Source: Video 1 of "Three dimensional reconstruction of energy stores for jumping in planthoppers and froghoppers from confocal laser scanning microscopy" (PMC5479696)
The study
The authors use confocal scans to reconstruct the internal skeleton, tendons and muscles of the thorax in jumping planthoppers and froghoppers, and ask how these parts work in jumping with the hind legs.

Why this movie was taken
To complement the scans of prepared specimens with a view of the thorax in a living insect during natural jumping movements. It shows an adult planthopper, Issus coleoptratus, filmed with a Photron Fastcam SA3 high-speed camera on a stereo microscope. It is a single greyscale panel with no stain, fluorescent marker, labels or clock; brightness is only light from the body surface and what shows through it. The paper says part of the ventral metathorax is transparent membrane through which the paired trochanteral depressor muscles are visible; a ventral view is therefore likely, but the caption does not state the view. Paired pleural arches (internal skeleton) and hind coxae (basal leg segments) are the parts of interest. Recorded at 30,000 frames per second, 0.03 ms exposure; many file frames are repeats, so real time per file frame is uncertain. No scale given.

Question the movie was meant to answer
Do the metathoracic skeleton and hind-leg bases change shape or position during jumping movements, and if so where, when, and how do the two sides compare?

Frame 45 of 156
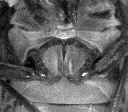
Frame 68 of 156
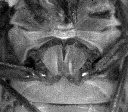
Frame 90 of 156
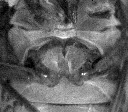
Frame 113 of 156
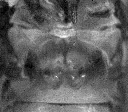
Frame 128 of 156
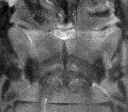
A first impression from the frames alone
One side of the catapult releases first and the other catches up during the stroke. Seen: the base beside the more transverse leg rounds out over the abdomen in frames 78-86, before its partner changes as much. Its pale lobe also shortens and folds earlier (frames 86-99). By frames 121-128 the sides are nearly level, and the end posture is almost mirror-symmetrical. The earlier estimate of the lead is about two recorded images, near 0.07 ms if images are consecutive. Established, from memory: adult Issus lack the nymphal gears but have small trochanteral protrusions that interact near the midline, and their hind legs are reported to start within a few hundredths of a millisecond. Inference: this lead is at or above that range, so one trochanter may unlatch first and mechanically trigger or drag the other. A lag that shrinks suggests coupling tightens during the stroke, rather than synchrony being set entirely at launch.

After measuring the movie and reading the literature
One hind-leg base appears to move slightly first
In the one filmed planthopper jump, the inner parts of one hind-leg base visibly move about one recorded image (about 0.03 ms if no images were removed) before their partners and are level by mid-stroke, but the thighs and outer parts of the two legs show no such lead, so the movie cannot tell a true early release from an uneven leg posture seen in one view.

A planthopper's hind legs must fire almost together or the insect spins. Does one side fire first here? The tests that would decide it, joint angles from two views and repeated jumps, cannot be run: there is one jump of one animal.

What is seen: the movie holds 21 distinct images. Nothing moves clearly in the first eight. At the tenth (frame 68) the inner part of the image-left leg base changes while the right does not; one image later 107 pixels have changed on the left against 8 on the right. In 3 of 3 inner structure pairs, the trochanter, the medial arch band and the coxa beside the pale lobe, the left leads by roughly one image, up to 1.6 later in the stroke. The trochanter edges lag by about two images in mid-stroke and are level by frame 113. The gap therefore widens before it closes, rather than simply shrinking.

What speaks against a whole-side lead: in 0 of 3 outer pairs, the femur, the tibia and the lateral coxal margin, does the left lead consistently; the right is level or ahead. A trochanter released late should delay its own femur, though motion at the joint between trochanter and femur could hide that. In lantern bugs such motion makes legs look unequal when the basal joints agree.

Two readings survive. The legs start in different postures, so equal rotation could look unequal in one view; a same-time model fits the edge curves somewhat better than a lag model, but both fits ended on parameter limits. I put this at 0.5. Alternatively the left side truly starts about one image early, which the arch band and coxa favour because leg posture alone does not readily explain them. I put this at 0.42. That one trochanter triggers or drags the other is untested, since contact is not visible.

Either way the timing is unremarkable. One image is 0.033 ms if none were removed, close to the 30 microseconds the paper quotes; the onset lag does not clearly exceed it.

The paper says the coxae move as a unit and the distal legs in unison, notes trochanteral protrusions that press together when cocked, and gives no left-right delay. Figures 1, 2, 3, 5, 6 and 7 show anatomy only. The two other movies opened cannot test it. The primary planthopper synchrony papers were not found in the open collection and remain unread. What is left as new is small: an unexplained apparent inner-side lead in one jump.

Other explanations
1. True earlier release of the left side by about one image, the right following. About 0.42. For: 3 of 3 inner pairs, including arch band and coxa. Against: 0 of 3 outer pairs; the lateral margin of the same coxa does not lead. Whether the right is dragged or triggered through midline contact is wholly untested: contact is not visible.
2. Left leg less fully cocked before release. Sub-case of either reading; not separable.
3. Local roll or yaw of the metathorax. About 0.05. Could mix an inner-left with an outer-right lead; mesothorax and abdomen are nearly still at u9-u11, so it would be local.
4. Specular or lighting artefact. About 0.03. Dark edges and arch band move as well as bright spots.
5. Repeated frames or compression cannot create a left-right difference within one image; they affect only absolute timing.

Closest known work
Nearest opened: PMC8714067 (lantern bugs): first hind-leg depressions synchronous within 0.2 ms frames, with the caution that femur angles can look unequal at equal coxo-trochanteral angles. Same question; coarser time, other family. New here: only a sub-0.1 ms apparent inner-side lead in one Issus jump. 
PMC5479696 (opened): same movie; 30-microsecond synchrony quoted, unison described, no lag measured. 
PMC12024582 (opened, passages): synchrony attributed to coxal microtrichia; no microsecond lag. 
PMC3233583 (opened, passages): simultaneous leg depression; no timing. 
PMC12108677 (opened, passages): coupled-leg robot. 
Burrows 2009, Burrows 2010 and Burrows and Sutton 2013 were not returned by searches and not read; from memory, unchecked, Burrows 2010 reports that moving one adult Issus trochanter drives the other.

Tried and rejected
My first draft gave posture 0.65 and judged the early-release reading "not supported"; matched-level lags for the arch band and coxa went against that, so it was lowered to 0.5 and the verdict changed to cannot tell. Its statement that coxal borders do not lead is narrowed to the lateral margin. The posture and lag model fits hit parameter bounds and are not relied on. Tracking after u13 and edge fits after u15 were dropped (poor matches, edge jumps). Lobe-width thresholds did not resolve onset, and the right lobe narrows too at u13-u14. Left-femur displacement along its axis is unreliable, so pixel change was used; pixel-change lags depend on local contrast, and were checked by normalising.

